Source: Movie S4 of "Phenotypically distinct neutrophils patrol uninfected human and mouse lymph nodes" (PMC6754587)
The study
The authors use flow cytometry, confocal imaging and intravital two-photon microscopy to ask whether neutrophils occur in mouse and human lymph nodes without infection or injury, and what they do there.

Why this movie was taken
It is part of the cell-transfer experiments. Neutrophils were isolated from the bone marrow of LysM-GFP mice by magnetic negative selection (98% purity; some may be immature) and injected intravenously, 2 million per mouse, into C57BL/6 mice. Here the popliteal lymph node of a recipient is imaged in the living mouse 4 days after transfer; an earlier time point, 24 h, is in another movie. GFP (green) marks transferred cells. The text does not say what the red, grey or yellow signals are. Single panel: 3D view of an 80 µm Z stack in a wire-frame box. Printed clock 00:00:00 to 00:45:20 (h:min:s); played at 10 fps. Scale bar 30 µm.

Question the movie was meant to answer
Can transferred GFP+ cells be found in the lymph node at this time after transfer, and if so, how do they behave over about 45 min?

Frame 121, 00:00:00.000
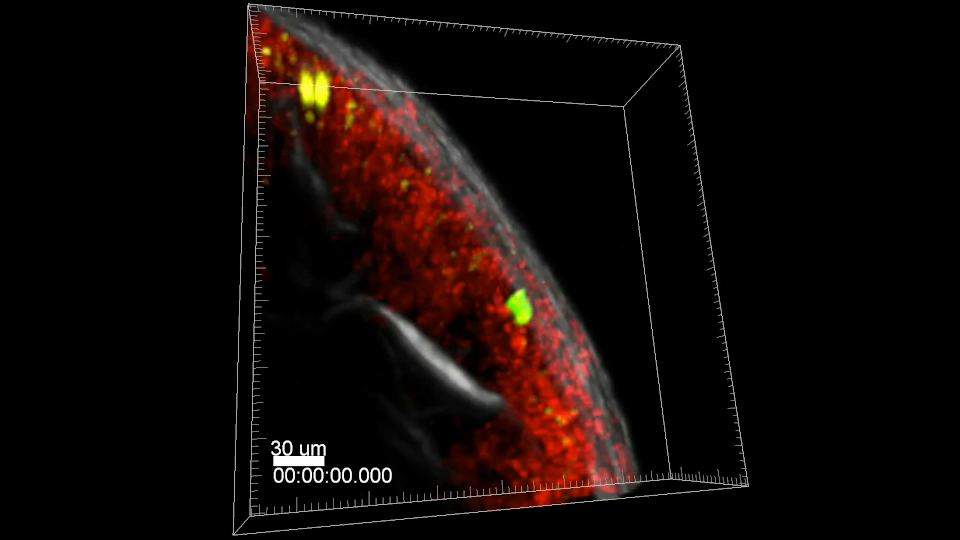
The popliteal lymph node filters lymph draining from the hind limb. Lymph enters the subcapsular sinus beneath a collagen-rich capsule and percolates inward past macrophages and lymphocytes, while blood-borne leukocytes can enter through high endothelial venules. Neutrophils are made in bone marrow and usually circulate for only hours to about a day, so the experiment asks whether transferred cells still occupy an uninjured node after four days, and whether they patrol it or stay put.

The movie's opening legend names two tissue signals, LYVE-1 for lymphatic vessels and collagen. At the start one GFP-bright cell lies in the outer node, 25–30 µm inside the outer edge of the collagen capsule; a thick collagen bundle deeper in may be a trabecula or vessel wall. The cell is intact, roughly 15 by 20 µm in this projection, with an indented, angular outline. That could mean active crawling or simply spreading between neighbours, and one frame cannot decide. It is large for a neutrophil, and LysM also drives GFP in monocytes and macrophages, so a rare contaminant is possible.

The tissue around it is densely speckled with LYVE-1, so the cell is in or beside lymphatic sinus tissue rather than plain lymphocyte parenchyma. In mouse nodes LYVE-1 is strong on medullary sinus endothelium, low on the subcapsular sinus floor and absent from its ceiling (PMC7204639); some macrophages carry it too. Two bright bodies farther along the cortex, and scattered specks, emit in both the GFP and LYVE-1 channels; they may be autofluorescent macrophages rather than transferred cells.

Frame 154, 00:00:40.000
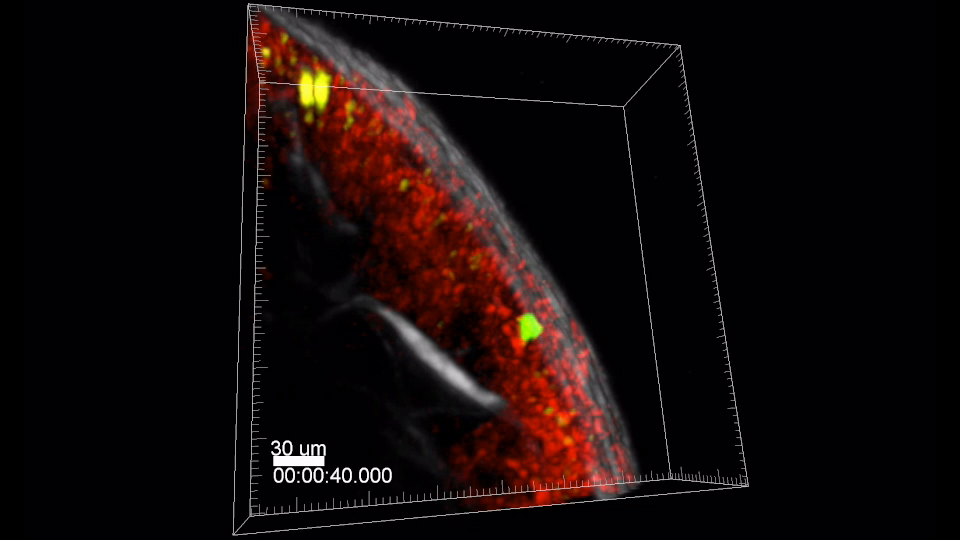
The GFP-bright cell is migrating through the outer node. It has moved roughly 12–14 µm, about a cell length, in 40 s, running nearly parallel to the capsule, while the collagen bundle and the two bright multichannel bodies hold their places, so tissue drift cannot account for the step. At close to 20 µm/min in projection, this is fast amoeboid crawling, well within what neutrophils achieve in other tissues. Its elongated, indented outline has become more compact and blunt-sided, as expected if actin pushes the front forward while myosin contraction draws in the rear and squeezes the cell past its neighbours.

This supports the crawling reading of its initial shape and makes a resident-like macrophage unlikely, though a monocyte remains possible. One step cannot show whether it is following a chemokine, scanning at random or being helped along by lymph flow. The stationary bodies still fit autofluorescent macrophages, but 40 s is too short to settle that.

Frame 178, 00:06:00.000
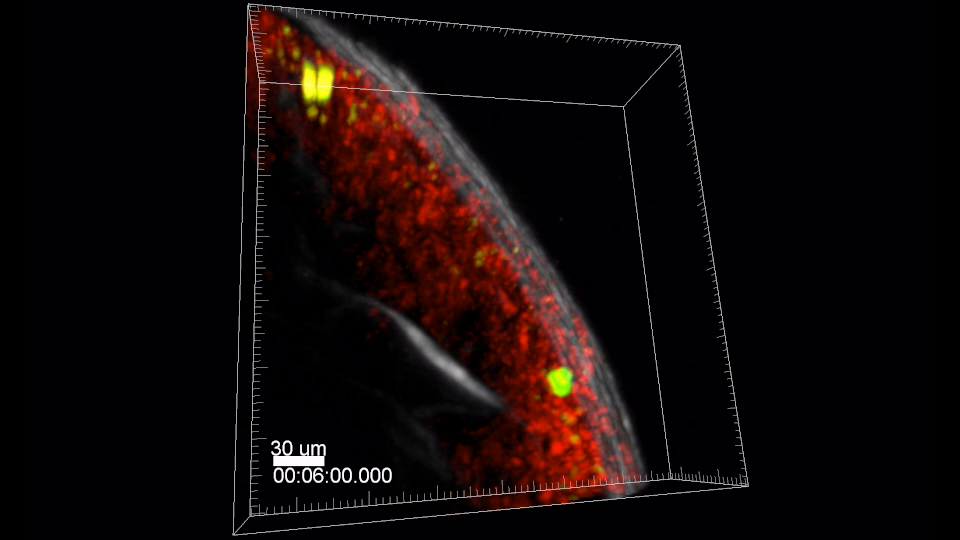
The GFP-bright cell doubles back, hesitates, and then runs again. After its fast step it retreats about 11 µm by 02:40, at only 5–7 µm/min, ending some 6 µm from where it was first seen while the tissue barely shifts. Meanwhile it keeps remodelling: it turns its long axis, and at 03:20 carries a deep cleft, probably between two competing protrusions. It then rounds up, elongates along the capsule and moves off parallel to it at about 18 µm/min over the last two minutes. Net displacement is near 37 µm, only about 7 µm/min overall, so the earlier fast step was a burst rather than its sustained speed.

Backtracking and shape change before it polarizes suggest that the cell's own actin and myosin drive the motion; steady carriage by lymph flow now looks less likely. Probably one protrusion won and set the direction, but a local cue, an adhesive contact or an obstacle could each explain the turn back. The two multichannel bodies shift no more than the surrounding tissue, which further supports their being sessile.

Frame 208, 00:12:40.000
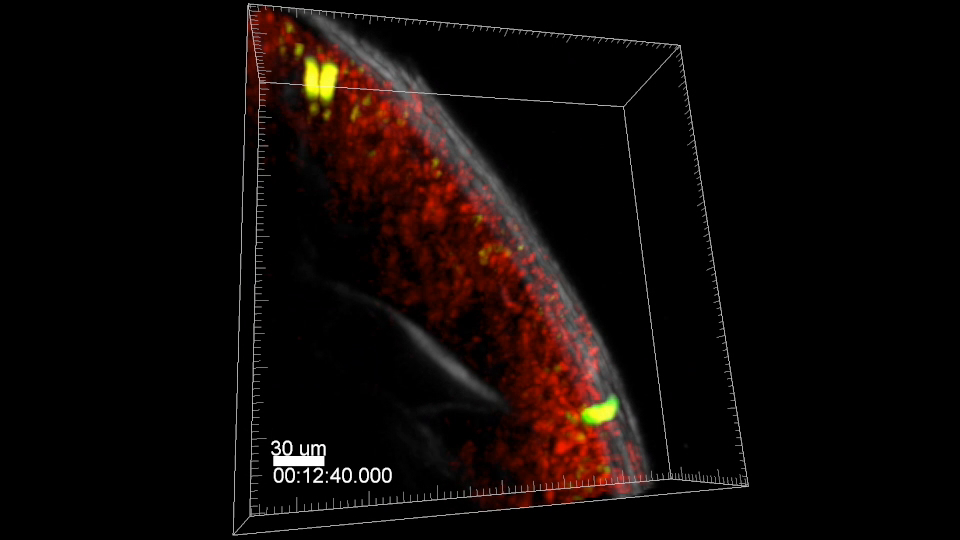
The GFP-bright cell turns from its path along the capsule and crawls outward to the capsule's inner edge. It slows to about 4 µm/min and by 08:00 has swung its long axis from along the capsule to nearly across it, then stretches to nearly 30 µm with one end toward the capsule. By 10:00 its inward end has drawn up, carrying the body about 9 µm outward. This looks like one amoeboid cycle, probably actin-driven extension at the front followed by myosin-driven retraction of the rear. It then moves mainly along the border at about 7 µm/min, backing a few micrometres inward at 12:00 before it elongates again, its curved outer end overlapping the collagen.

Net displacement is about 30 µm, or 4–5 µm/min. The border it has reached is probably near the subcapsular sinus, but this projection cannot show whether it has entered the sinus or lies above or below the fibres. A chemokine, a matrix contact or random turning could explain the detour.

The cell brightens in the LYVE-1 channel as it crosses dense LYVE-1 tissue. Overlap in depth must contribute, but the signal stays high where its surroundings are dimmer, so GFP bleed-through, autofluorescence or bound antibody is also possible. Multichannel signal alone is therefore weak evidence that the stationary bodies are autofluorescent macrophages.

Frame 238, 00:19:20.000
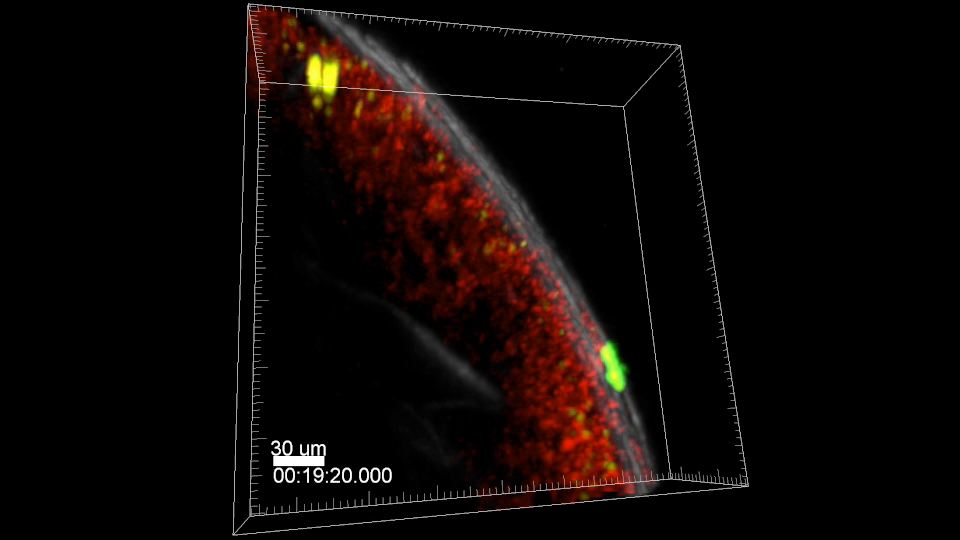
The GFP-bright cell completes its outward turn, leaves the LYVE-1-rich tissue and crawls along the collagen capsule. Within the first 40 s its inward end draws up and its body shifts about 8 µm outward, again consistent with myosin-driven rear retraction, and LYVE-1 signal around it falls by more than half relative to the tissue inside. It then follows the fibres toward the two stationary bodies at mostly 3–8 µm/min, covering about 25 µm net. Along the way it rounds up, stretches along the fibres, shortens with a blunt projection toward the parenchyma, and stretches again to about 30 µm while its centre hardly advances.

Alignment with the collagen suggests that fibres or a narrow space guide it, although stronger adhesion could explain its slowing. The cell now overlaps the outer collagen, and its ragged outer edge reaches the capsule's apparent border. It may be within the capsule or squeezed beneath it in the subcapsular sinus, whose ceiling lacks LYVE-1 (PMC7204639), so a weak label does not exclude the sinus. Depth overlap prevents a decision and no exit is shown. Drifting with the lymph would not readily produce these repeated shape cycles, so active crawling remains the best reading.

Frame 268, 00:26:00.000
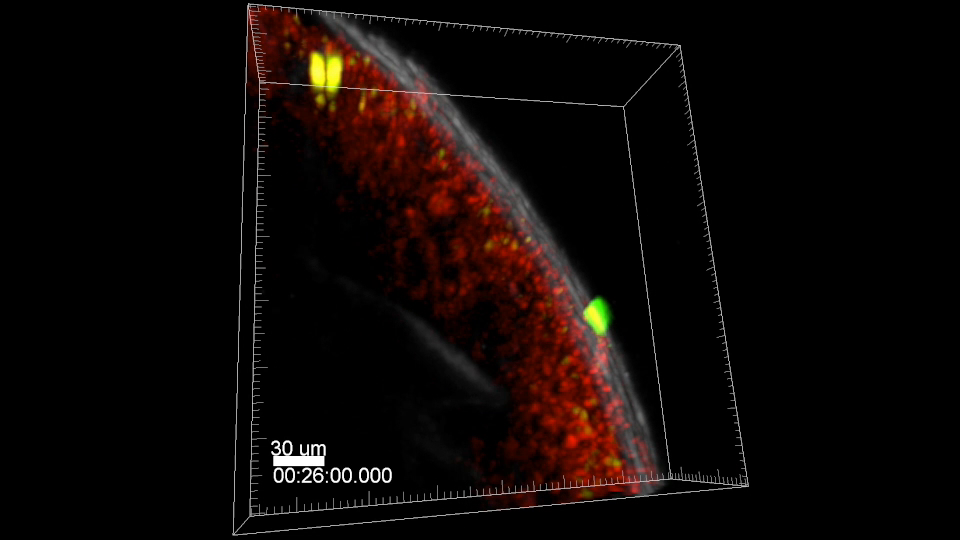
The GFP-bright cell keeps crawling along the capsule in the same direction, advancing about 30 µm net, or 4–5 µm/min, while the surrounding tissue shifts only 2–3 µm. Two extension–retraction cycles account for most of this. The trailing end first draws up about 20 µm by 21:20 while the front advances only about 8 µm, leaving the cell compact. It nearly stalls until about 23:20, with a lobed outline that may reflect protrusions being tested. The front then reaches forward about 10 µm, stretching the cell along the fibres, before the rear catches up. Actin-driven extension probably alternates with myosin-driven contraction.

Some 13 minutes of travel along the capsule, mostly in one direction, strengthens the case for guidance by fibres or a narrow space, though a chemokine gradient remains possible. Much of the cell now projects beyond the capsule's apparent outer edge. My earlier options should therefore include the capsule's outer face, but capsule curvature and depth overlap prevent a conclusion that it has left the node.

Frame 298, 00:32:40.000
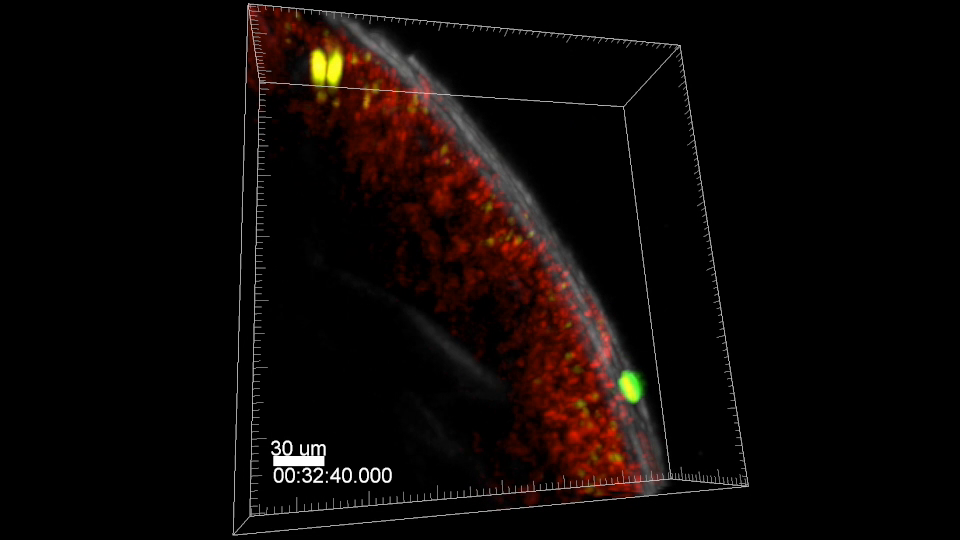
The GFP-bright cell reverses polarity and retraces its path along the capsule, now heading away from the two stationary bodies. It barely moves until 26:40, then stretches to nearly 30 µm along the fibres in the new direction. By 29:20 this leading end has held its place while the opposite end has drawn up about 10 µm, probably because myosin contraction has shifted to the former front. After re-elongating, the cell speeds up from about 9 µm/min to 17–18 µm/min in the final 80 s, matching its early bursts. Net travel is about 46 µm, or 7 µm/min, against a few micrometres of tissue shift.

The reversal weakens my suggestion of a steady chemokine gradient and argues further against carriage by flow; fibres or a narrow space could set the axis without dictating direction. The fast return also shows that capsular contact need not slow the cell. It now overlaps the collagen more fully, so no exit from the node is shown.

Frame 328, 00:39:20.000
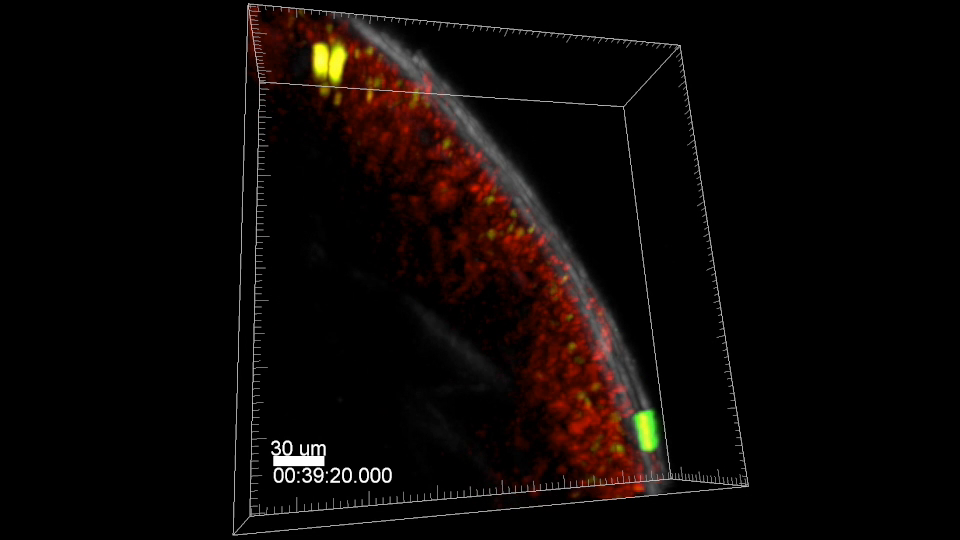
The GFP-bright cell keeps its reversed polarity and continues along the capsule away from the two stationary bodies, but its fast run gives way to slower crawling. It covers about 28 µm, or 4 µm/min, while the tissue drifts about 4–5 µm roughly the opposite way. It travels at about 8 µm/min until 34:40, then lengthens from about 19 to 28 µm by 36:00 as its front advances more than its rear. Its rear then draws up during another short step, and from 38:00 it hardly moves, blunt at both ends. Front extension is probably outpacing rear release, perhaps because adhesion or a tight space holds the rear.

Holding one axis through both outward and return travel supports guidance by collagen or a narrow space. The cell now lies across most of the capsule's thickness. It has passed a cluster of LYVE-1 spots around a darker centre at the border between capsule and inner tissue, perhaps a lymphatic channel in profile, and beside it a dark, LYVE-1-poor strip separates the collagen from the LYVE-1-rich tissue, as a subcapsular sinus might. Depth overlap still prevents placing the cell in the sinus, within the capsule or on its outer face.

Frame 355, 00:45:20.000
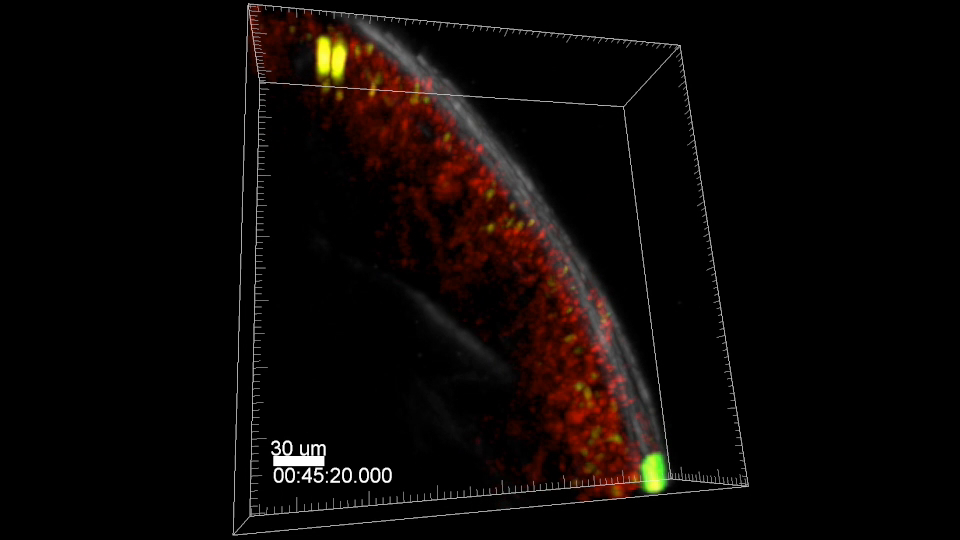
The GFP-bright cell resumes its trip along the capsule, still heading away from the two stationary bodies, and reaches the edge of the imaged volume. It covers about 25 µm net, or 4 µm/min, while the tissue drifts a few micrometres the opposite way. It first stretches to about 28 µm as its front leads. By 42:00 its rear has drawn up about 5 µm and a short bulge points outward across the fibres, perhaps a competing protrusion or cortex pushed out by contraction. The bulge soon shrinks, and after a near stall the cell advances about 11 µm in the final 80 s.

Repeated extension, contraction and pausing fit actin–myosin crawling guided by the capsule. The movie therefore shows a motile GFP-bright cell at the node four days after transfer, consistent with a transferred neutrophil outlasting its usual circulating life, though GFP alone cannot exclude a monocyte. One cell cannot establish typical behaviour or function. Its last frame shows it at the volume's edge, not leaving the node.

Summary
A popliteal node filters lymph beneath a collagen capsule, and neutrophils can enter from blood or lymph and crawl by amoeboid movement. Four days after transfer, one GFP-bright cell, probably a transferred neutrophil, crawls throughout the movie. From 00:00 it moves through outer tissue rich in the lymphatic marker LYVE-1, parallel to the capsule: it bursts to about 20 µm/min, doubles back about 11 µm by 02:40, remodels its outline and runs on by 06:00. Between 06:00 and 12:40 it turns outward to the capsule's inner edge, then leaves the LYVE-1-rich tissue and follows the collagen one way until about 26:00. It next reverses, retracing its path with a burst of 15–19 µm/min by 32:40, and continues more slowly to the edge of the imaged volume at 45:20.

After the opening burst, net speed over each interval is 4–7 µm/min. Repeated front extension and rear retraction suggest actin-driven protrusion and myosin contraction rather than passive carriage. Two bright multichannel bodies shift only with the drifting tissue.

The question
Yes, for one probable transferred cell. A GFP-bright cell is present at the node at four days, visible from 00:00 to 45:20. It is motile, with pauses, an early backtrack (00:40 to 02:40), a turn to the capsule (06:00 to 19:20) and a reversal (26:00 to 32:40). Because the recipients make no GFP, its signal should derive from donor cells, unless it is autofluorescence; the cell also emits in the LYVE-1 channel, which may be bleed-through. It could, however, be a contaminating donor monocyte or a host phagocyte carrying engulfed GFP. The stationary bodies cannot be counted as transferred cells. One cell in one node gives no frequency, typical behaviour or function, and the movie shows neither entry nor exit.

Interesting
First, the cell leaves LYVE-1-rich tissue and then travels along the capsule. It could be using the subcapsular sinus, perhaps on its way out, or following collagen. In resting nodes, neutrophils delivered by lymph stay mainly in the subcapsular and medullary sinuses (PMC8231499), so sinus travel is plausible. I am confident of the path in projection, but not of its compartment: depths overlap, the tissue drifts and its signals fade, and LYVE-1 is absent from the sinus ceiling and low on its floor (PMC7204639). Labelling ceiling (ACKR4) and floor (MAdCAM-1) endothelium and viewing single optical sections would place it.

Second, the cell reverses along the same axis. This could mean that fibres or a narrow space set the track without dictating direction, as in patrol. The reversal is clear, but its cause is a guess. Tracking many cells with fibre orientation, with and without integrin or chemokine-receptor blockade, would test it.

Third, the two bright bodies stay put for 45 min. They may be autofluorescent macrophages, macrophages holding engulfed donor material, or arrested transferred cells. My confidence in any identity is low. Spectral imaging of uninjected nodes, plus CD169 and Ly6G staining afterwards, would separate these and help identify the crawling cell.

